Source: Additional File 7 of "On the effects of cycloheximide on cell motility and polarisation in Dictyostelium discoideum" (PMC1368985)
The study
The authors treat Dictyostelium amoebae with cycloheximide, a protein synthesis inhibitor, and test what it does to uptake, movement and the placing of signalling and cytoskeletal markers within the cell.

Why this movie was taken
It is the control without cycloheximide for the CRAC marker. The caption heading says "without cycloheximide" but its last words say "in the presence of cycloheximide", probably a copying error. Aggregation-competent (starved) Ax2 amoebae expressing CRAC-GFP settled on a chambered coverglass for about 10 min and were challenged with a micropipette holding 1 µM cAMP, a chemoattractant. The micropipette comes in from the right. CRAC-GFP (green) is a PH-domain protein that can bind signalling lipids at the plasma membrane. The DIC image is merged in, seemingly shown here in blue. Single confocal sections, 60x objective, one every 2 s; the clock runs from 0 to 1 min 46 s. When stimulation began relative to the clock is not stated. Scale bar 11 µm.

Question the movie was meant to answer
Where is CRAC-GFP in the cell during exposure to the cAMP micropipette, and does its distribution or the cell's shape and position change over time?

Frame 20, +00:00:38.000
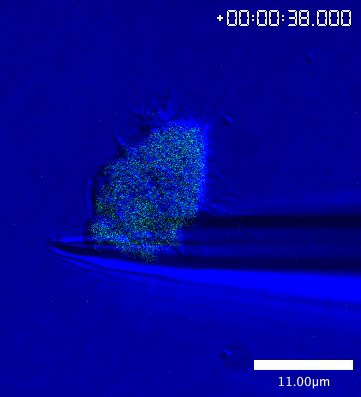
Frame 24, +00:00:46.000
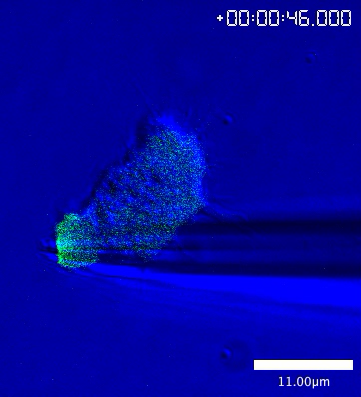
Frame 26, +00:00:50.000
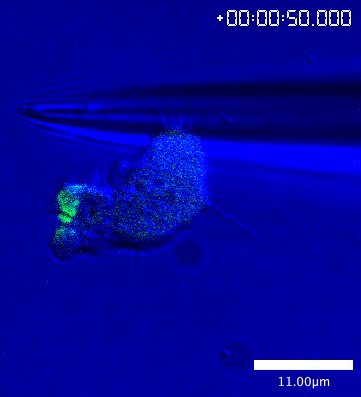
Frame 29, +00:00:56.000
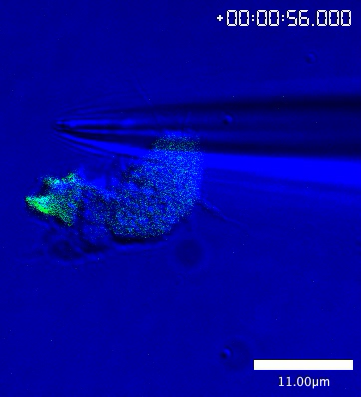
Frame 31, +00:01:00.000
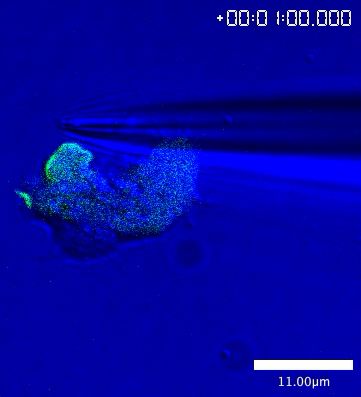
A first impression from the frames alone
New pseudopods push out before CRAC-GFP visibly accumulates on them. The frames show lobes of about 1 to 5 µm forming with probe no brighter than the cytosol. A CRAC-GFP crescent follows after roughly 4 to 8 s. The order repeats in several new fronts of one cell. Other work reports that PIP3 signalling is not essential for gradient sensing, so this is not a new principle. The inference is that PIP3 here reinforces a protrusion already begun by another route, such as Ras/actin, pressure or another kinase. Thin lobes fill little of a confocal section, so weak early recruitment could be missed.

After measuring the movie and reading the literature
Two of five pseudopods bulge before CRAC-GFP gathers
In one crawling amoeba, two of five new fronts pushed out for about 2 to 6 seconds before a reporter of the signalling lipid PIP3 became clearly enriched there; one front carried the reporter from its first frame and two were ambiguous.

The decisive tests are missing. There is no volume marker to exclude thin lobes, and no actin or Ras reporter or PI3K loss to test mechanism; none can be run on these files. The claim kept is therefore small: in 2 of 5 fronts of one cell, the edge moved out about 2-6 s before visible CRAC-GFP enrichment.

The clearest case is the third front. Its edge went from 3.3 to 9.3 um between 36 and 42 s with tip signal at or below about 1.2 times cytosol, doubling at 44 s. Its rim passes control level at 42 s, and its interior is already 1.47 times cytosol at 38 s. The fourth front appears in DIC at 76 s without enrichment and brightens at 80-82 s, though a 34-pixel rim reads 1.29 at 78 s.

The other three do not support the claim cleanly. The flank bulge advanced with dim tip at 2-6 s, but the same line was bright at 0 s. The fifth front is about twice cytosol when first measurable, although DIC hints at an earlier out-of-section lobe. A front at 58 s, not listed by the first reader, was enriched from its first frame.

Across the whole contour, rim signal correlates best with edge movement 2 s earlier, but this measure is biased towards a lag, and most fast edges are already enriched: median rim 3.09 against 1.18 for still edges. In the cycloheximide CRAC movie, one of four fronts lags by 2-4 s, one by about a frame, one rises with the edge and one has CRAC first. The PI3K and actin movies cannot test CRAC timing.

What is seen is an order of visible events in two fronts. That PIP3 itself comes late, or reinforces a protrusion begun by actin, Ras or pressure, is inference. Optical masking is a strong rival: tip ratios of 0.2-0.5 in front 3 show a lobe partly out of section, and section area shrank before it.

The source paper reports that CRAC localises towards the pipette; Figure 3A shows crescent frames only. The idea that protrusion and steering need not start with PI3K is in print by title (Andrew and Insall 2007). The nearest paper opened, the review PMC7465517, gave no lag in the passages returned. What is left is a two-front measurement in one cell: a modest example of a known idea.

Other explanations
(1) Thin-lobe or focal artefact. For: front 3 tip ratio 0.20-0.54 at 38-40 s; cell section area shrinks from 204 to about 139 um2 between 20 and 36 s, so the cell or focus moved in z; front 5 starts out of section in DIC. Against: front 4 at 76-78 s is at cytosol brightness and looks in section. About 0.4 as the main explanation. (2) Slow or insensitive probe: noisy CRAC-GFP shows early PIP3 late. For: speckled, low signal. Against: CRAC rises within a frame at the 58 s front and at S6 24 s. About 0.25, overlapping (1). (3) Lobes start as blebs, with PIP3 coming as actin reassembles. For: organelle-poor lobes, about 1 um/s in front 3. Against: no actin marker, no cortex scar seen. About 0.15. (4) Pipette movement sets the timing, so CRAC reports the later rise of cAMP. Fits front 4; front 3 fits poorly because the pipette was parked. About 0.2. The rivals can act together, so the figures do not sum to one.

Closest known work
Opened, keyword search only: PMC7465517, a review of pseudopod symmetry breaking naming Ras activation and branched F-actin as key pseudopod components (abstract opening); matches to PIP3 and Andrew fell only in its references. Same subject; no CRAC lag seen. It is the nearest paper I opened. PMC13012077, Ras/actin orienting pseudopods, opened, no keyword match. Not opened: Andrew and Insall 2007 (no PMC copy; title only), PI3K-independent chemotaxis through random protrusions: same implication; whether it reports a PIP3 lag is unread, and my memory that it does is a lead only. PMC6432713 (abstract opening): Ras-GTP excitation induces PIP3; differs, no edge timing seen. PMC3096608 (abstract opening): self-generated pseudopod cycle model. PMC5813501 (abstract opening): cup-dependent Ras/PIP3 amplification in macropinocytosis. Left as new: only the measured lag in two fronts of this cell; the principle is not new.

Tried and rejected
New-area masks for the flank bulge (values 1.7-2.4 contaminated by the neighbouring front). Front 5 profile line (missed the lobe; tip 0.38-1.21). First contour analysis (rim diluted by halo; S6 then gave 90% of fast points below 1.3), redone in a check. S9 contour result rejected: segmentation flicker (1436 fast points, rim 0.86, ragged self-correlation); its +4 s peak is not used. By eye PI3K in S9 appears in a new lobe within about one frame, unmeasured and against a long lag for PI3K. S6 contour peak of +6 s not relied on, because the front-by-front measure is mixed. My first version of this report counted the flank bulge as a clean case; the 0 s tip ratio of 2.00 does not allow that.

